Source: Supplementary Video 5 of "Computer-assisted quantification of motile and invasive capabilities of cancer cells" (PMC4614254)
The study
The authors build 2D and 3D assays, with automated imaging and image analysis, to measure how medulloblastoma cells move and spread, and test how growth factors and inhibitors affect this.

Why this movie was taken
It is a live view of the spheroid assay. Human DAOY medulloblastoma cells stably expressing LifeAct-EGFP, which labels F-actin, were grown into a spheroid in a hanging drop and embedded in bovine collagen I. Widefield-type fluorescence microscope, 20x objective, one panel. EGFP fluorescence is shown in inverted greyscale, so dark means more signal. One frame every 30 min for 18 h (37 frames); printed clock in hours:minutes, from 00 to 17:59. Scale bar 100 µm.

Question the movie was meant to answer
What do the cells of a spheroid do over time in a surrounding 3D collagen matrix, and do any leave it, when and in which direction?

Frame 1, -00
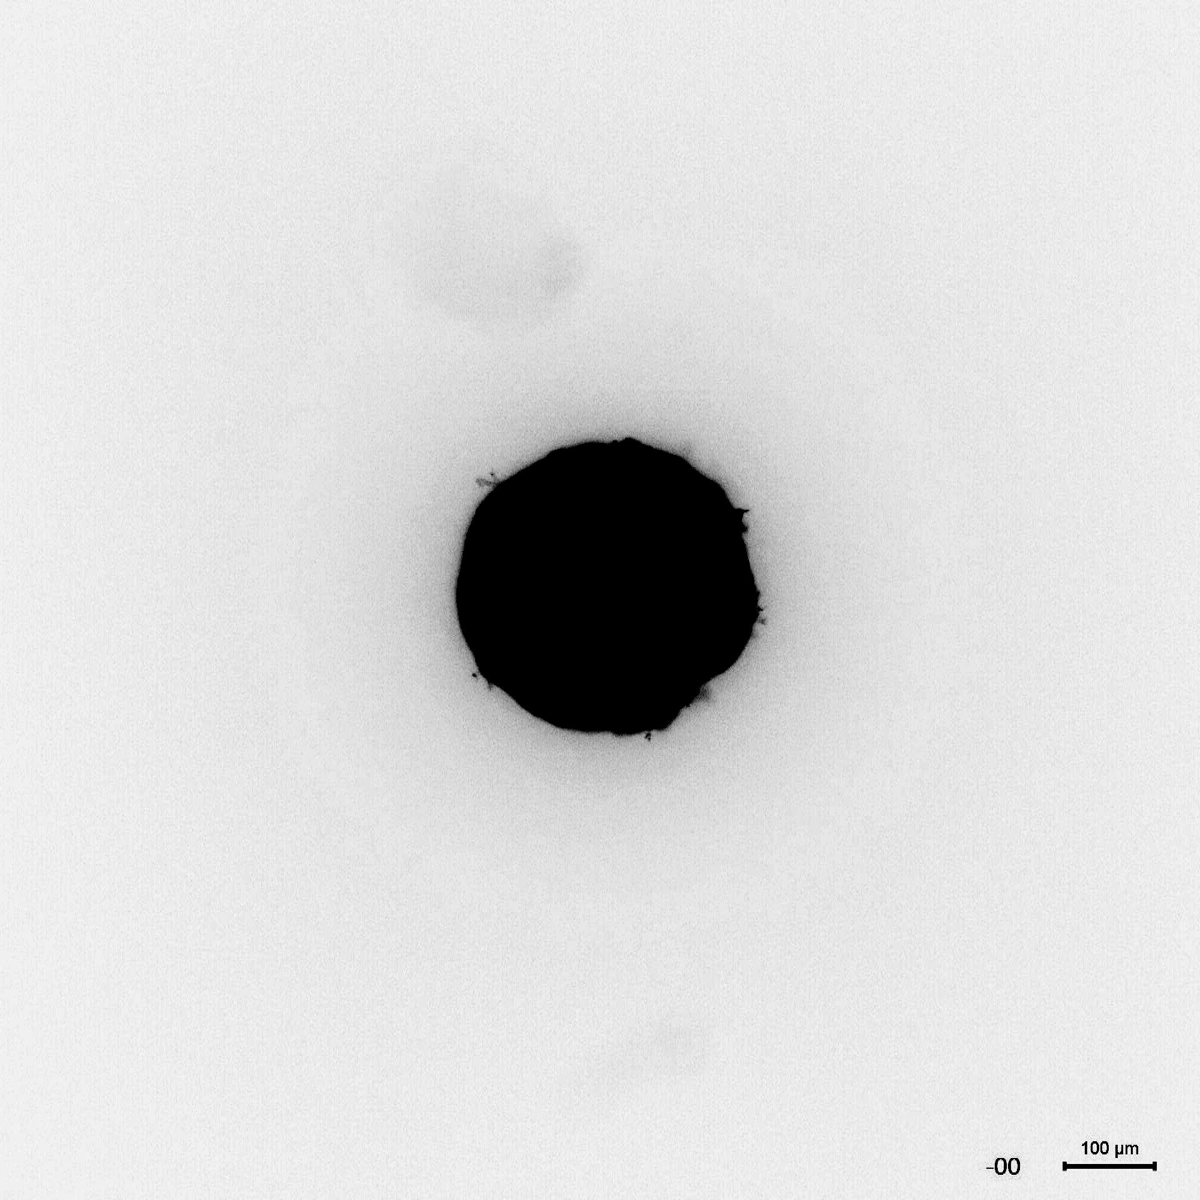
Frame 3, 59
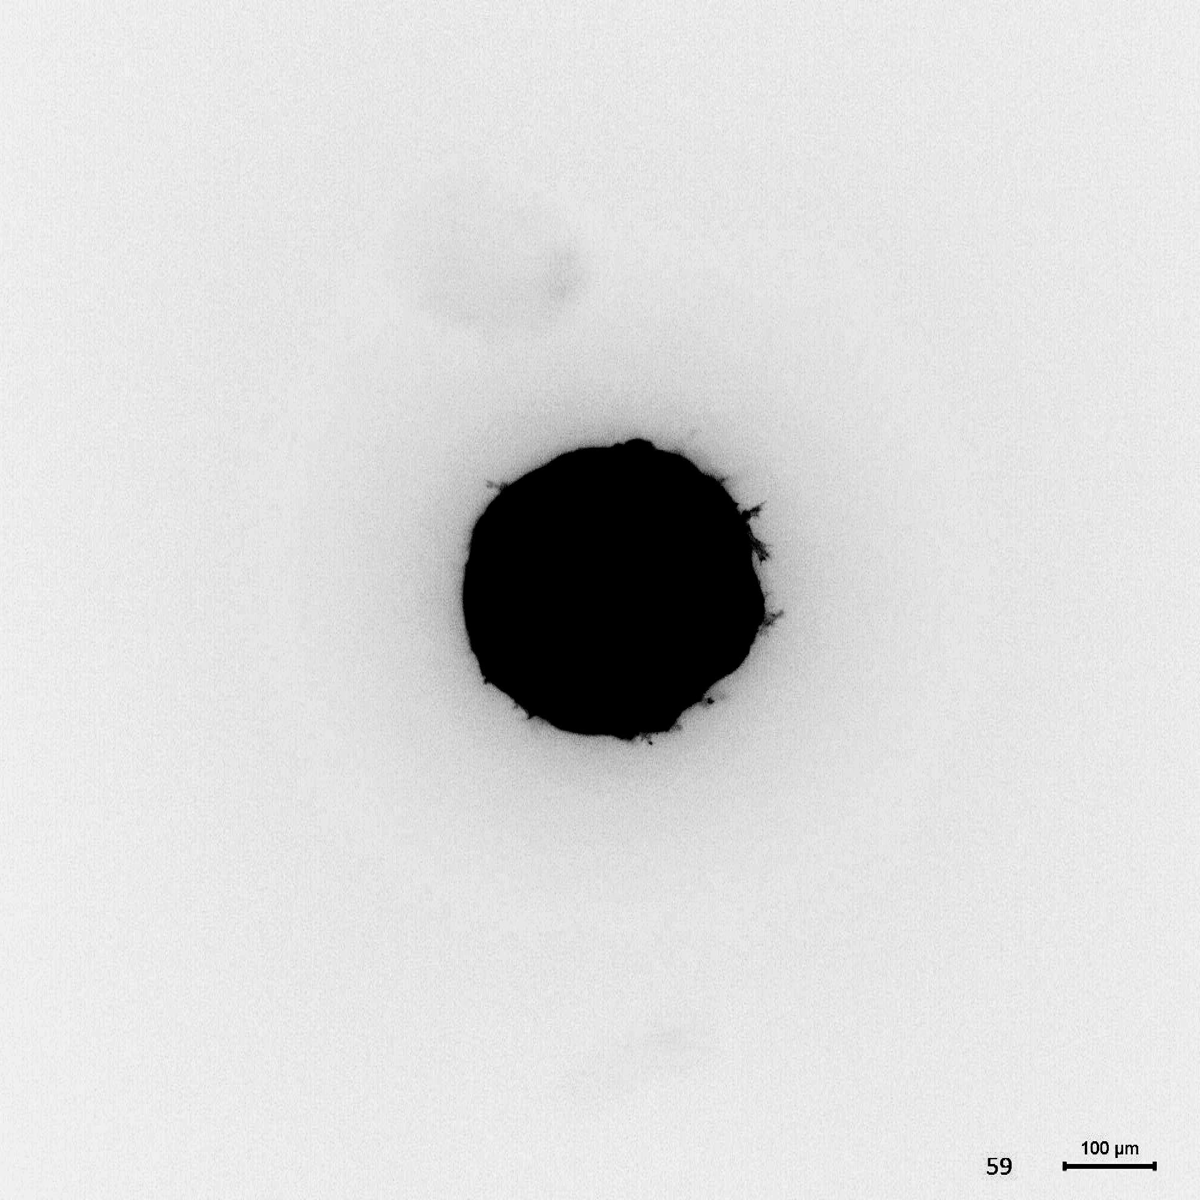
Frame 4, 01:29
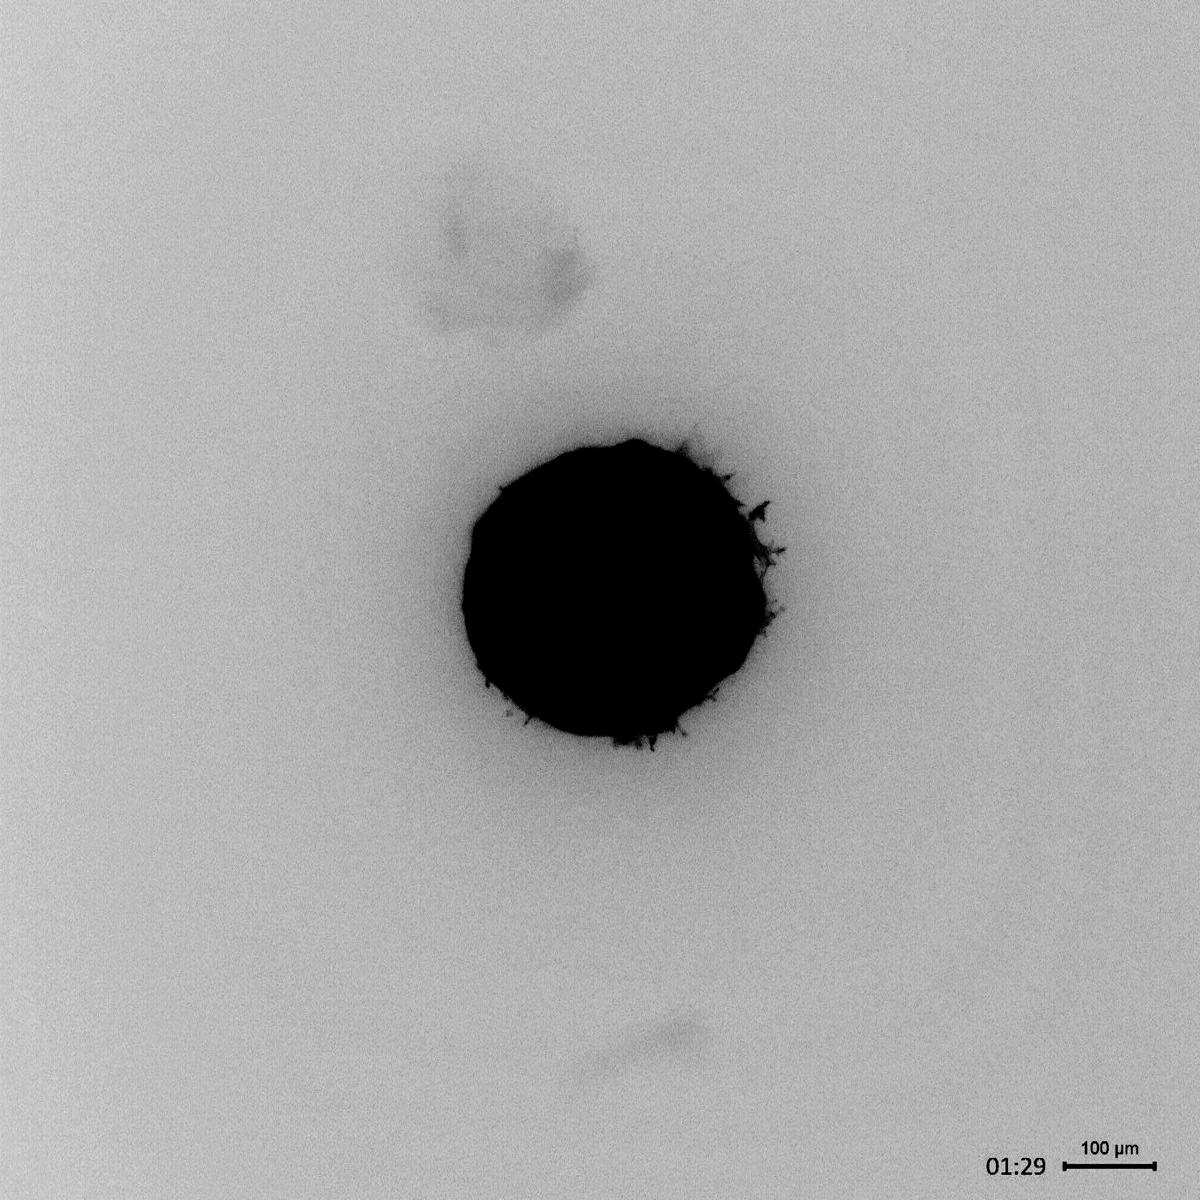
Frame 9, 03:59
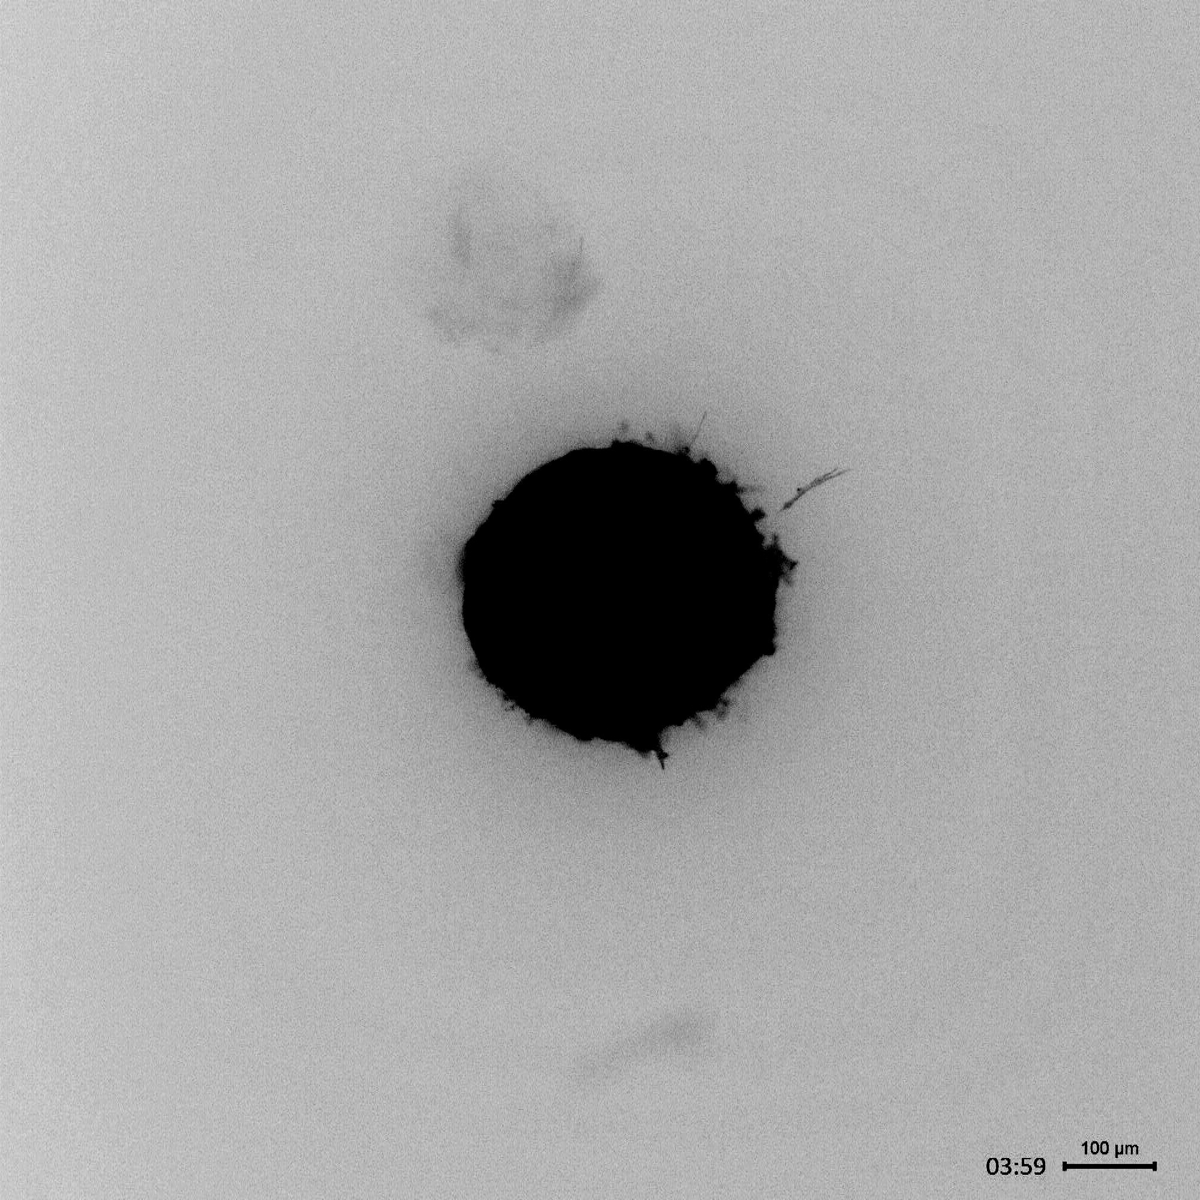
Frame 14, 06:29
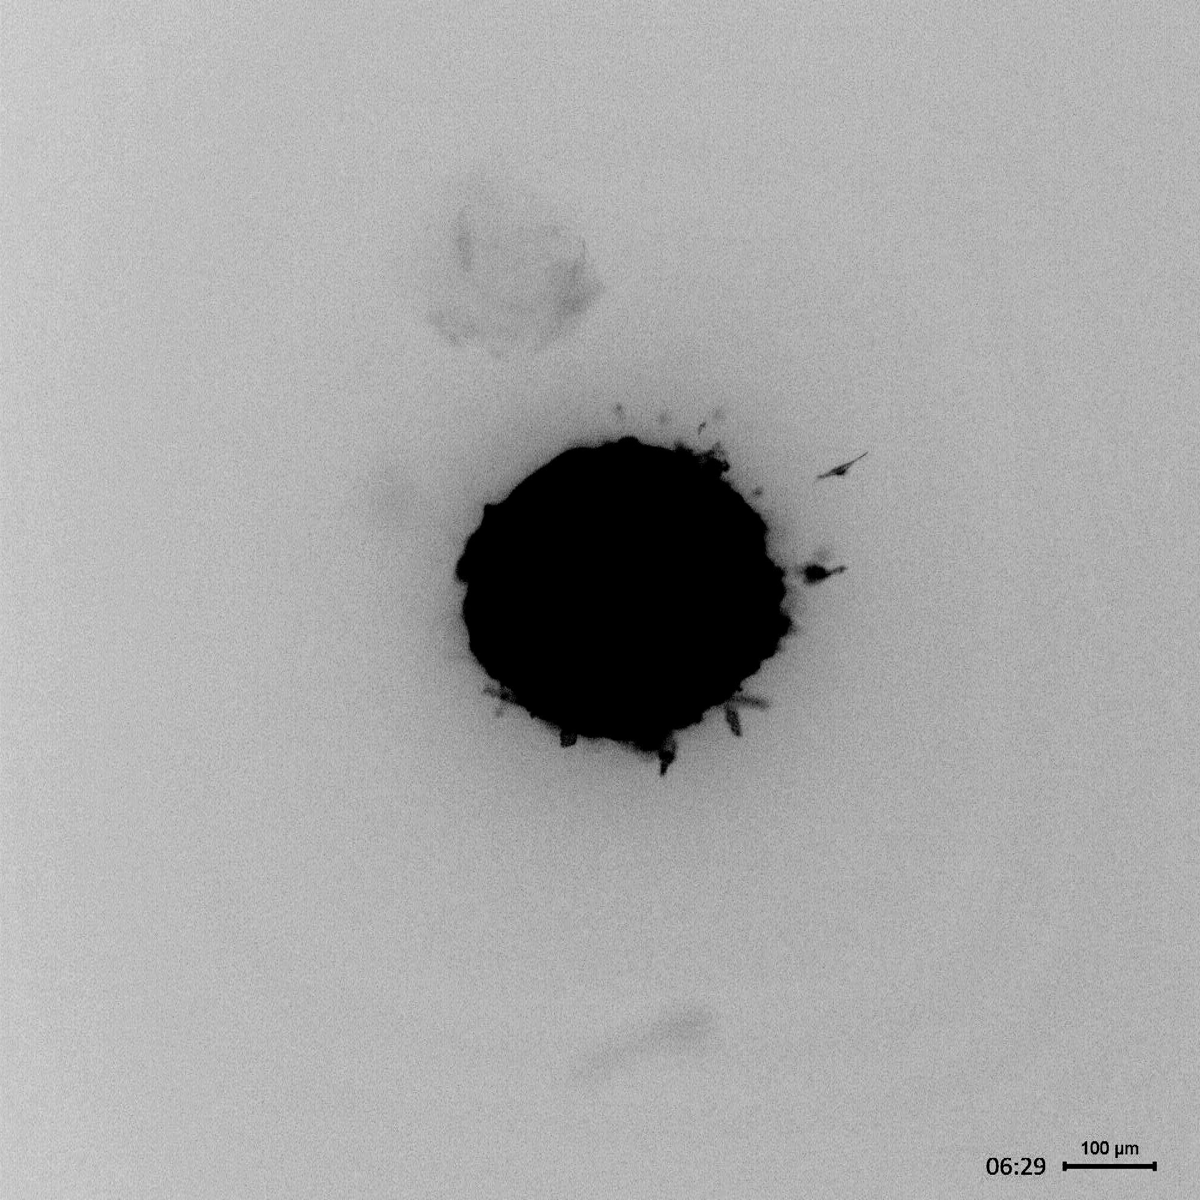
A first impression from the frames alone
Objects on opposite sides of the spheroid both drift toward it, as if the collagen were being drawn in. Frames: the cloud moves down and the streak moves up over 18 h, roughly 30 and 45 µm closer, while the spheroid hardly shifts vertically. Opposite motions cannot come from stage drift. The approach looks gradual and was under way before most cells escaped. Known: tumour spheroids of some cell types contract collagen. Inference: traction from the cohesive mass, not only from escaped cells, may pull in the gel. Gel settling, or movement of the objects themselves, remains possible, and there are only two markers, both along one axis.

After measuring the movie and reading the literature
Blurred objects converge on a brain-tumour spheroid in collagen
In one movie of one medulloblastoma spheroid, both of the two blurred objects lying on opposite sides moved roughly 35 µm closer to it over about 16 hours; pulling on the collagen is the likeliest cause, but this was not tested and there is no cell-free gel or second measurable spheroid.

The decisive tests are missing: there is no cell-free gel, no myosin inhibitor, no ring of beads, and no second spheroid with markers. What follows is one spheroid and two markers.

A spheroid that grips its matrix should pull nearby objects inward even while its own cells crawl outward. Two out-of-focus fluorescent objects, a cloud above and a streak below, allow a look. Both (2 of 2) approached. Between frames 4 and 37 the cloud moved down 26 px and the streak's head up 40 px (1 px is about 1.07 µm). Injected shifts were recovered to within about a pixel. Sideways, both objects and the spheroid drifted alike by 13-14 px, so drift or rotation cannot make the objects approach each other. Relative to the spheroid centre they came 32 and 34 px closer. Some 8 px of separation was lost between frames 4 and 7, around when the first cell broke free, and more before that in frames with different display scaling.

Focus changed, so I tested whether magnification could mimic convergence. The cloud's parts kept their spacing to a fraction of a pixel while travelling 26 px, which speaks against it. Rescaled-template fits were weaker: only 2 of 6 preferred scale 1.00, and the streak mildly preferred smaller scales.

Several measurements go against a simple inward pull. A centre-directed pull should have closed the horizontal gap by about 16 px; it closed by 0.6 px. The farther object moved as much as the nearer one. The cloud nearly stalled between frames 25 and 31, so the late speeding-up is the streak's alone. The streak's tail moved less than its head, so it may be reshaping living cells. Passive gel shrinkage therefore remains a serious rival. None of five other movies gave a usable marker.

The source paper counts outward cells. It mentions collagen tethering around single cells leaving beads, but I found no inward gel motion in the passages or in Figures 1, 3, 4 and 5.

The behaviour itself is known. CT26 spheroids contract collagen by 3 h, before cells leave at 9-12 h (PMC4896628), and glioblastoma and breast spheroid forces have been measured this way (PMC7192581). A later DAOY spheroid paper gave no contraction passage. What would be new is only the cell type.

Verdict: the convergence is seen; that the spheroid causes it is inferred (about 0.55); that the cohesive mass rather than escaped cells does so rests on timing in the first three hours. Beads around the spheroid, a cell-free gel and a myosin inhibitor would settle it.

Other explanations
1. Passive gel shrinkage or settling after polymerisation (about 0.22). For: fastest in the first 3 h, one-axis convergence, no decay with distance. Against: convergence speeds up again after 9 h, but this rests on the streak alone. Not excluded.
2. The objects move or reshape by themselves, for example live LA-EGFP clumps (about 0.16). For: both appear in the EGFP channel; streak head moved 40 px and tail 30 px; late acceleration is the streak's. Against: the cloud translates without deforming.
3. Focus-dependent magnification (about 0.06). For: cloud sharpens; in rescaled-template fits only 2 of 6 pairs preferred scale 1.00. One cloud pair preferred 0.94 and the three streak pairs 0.91-0.97, all by small margins (up to about 0.01 in correlation). Sharpening alone could favour smaller scales. Against: a zoom large enough would bring the cloud's parts 6-9% closer; their 88-px spacing changed by about 0.1 px, and the streak's tracked ends moved apart rather than together.
4. Stage drift, field rotation or display change (about 0.01): excluded as the main cause by opposite y with equal x motion.

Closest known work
Nearest: PMC4896628 (opened at passages). CT26 spheroids pull collagen I inward, detected by 3 h, with first cells leaving at 9-12 h; the authors conclude surface cells, not disseminated cells, start it. Same: inward motion before escape while the spheroid grows. Differs: cell line, full flow maps with bead validation and ablation, n = 19, later escape. Left as new: only a possible instance in DAOY medulloblastoma, from one spheroid.
PMC7192581 (opened at passages): contractile forces of glioblastoma and breast spheroids from bead displacement in collagen; not medulloblastoma.
PMC6966681 (opened at passages): DAOY spheroids in bovine collagen I; invasion measured, no contraction passage found.
PMC7854660, PMC10585335, PMC12914736: search abstracts only; spheroid-driven collagen deformation as an established field.

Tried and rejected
Optical zoom from focus drift: judged unlikely from the unchanged spacing of cloud sub-regions. The rescaled-template fits do not settle it: 2 of 6 prefer scale 1.00 and the streak mildly prefers below 1.
Rotation or stage drift: rejected by equal x and opposite y displacement.
Streak head-to-tail strain as a gel strain measure: dropped, as the straight tail can slide in the match.
Sharpness as an axial-motion measure: ambiguous; the cloud's normalised gradient rose (0.067 to 0.082) and the streak's fell (0.088 to 0.076).
Bead movies as replicates: template and circle fits scatter by tens of pixels; no evidence either way.
Decay with distance: expected, not seen by frame 37 (32 against 34 px); depth and centre uncertainties weaken the test.
A check returned no output and was rerun as a check.

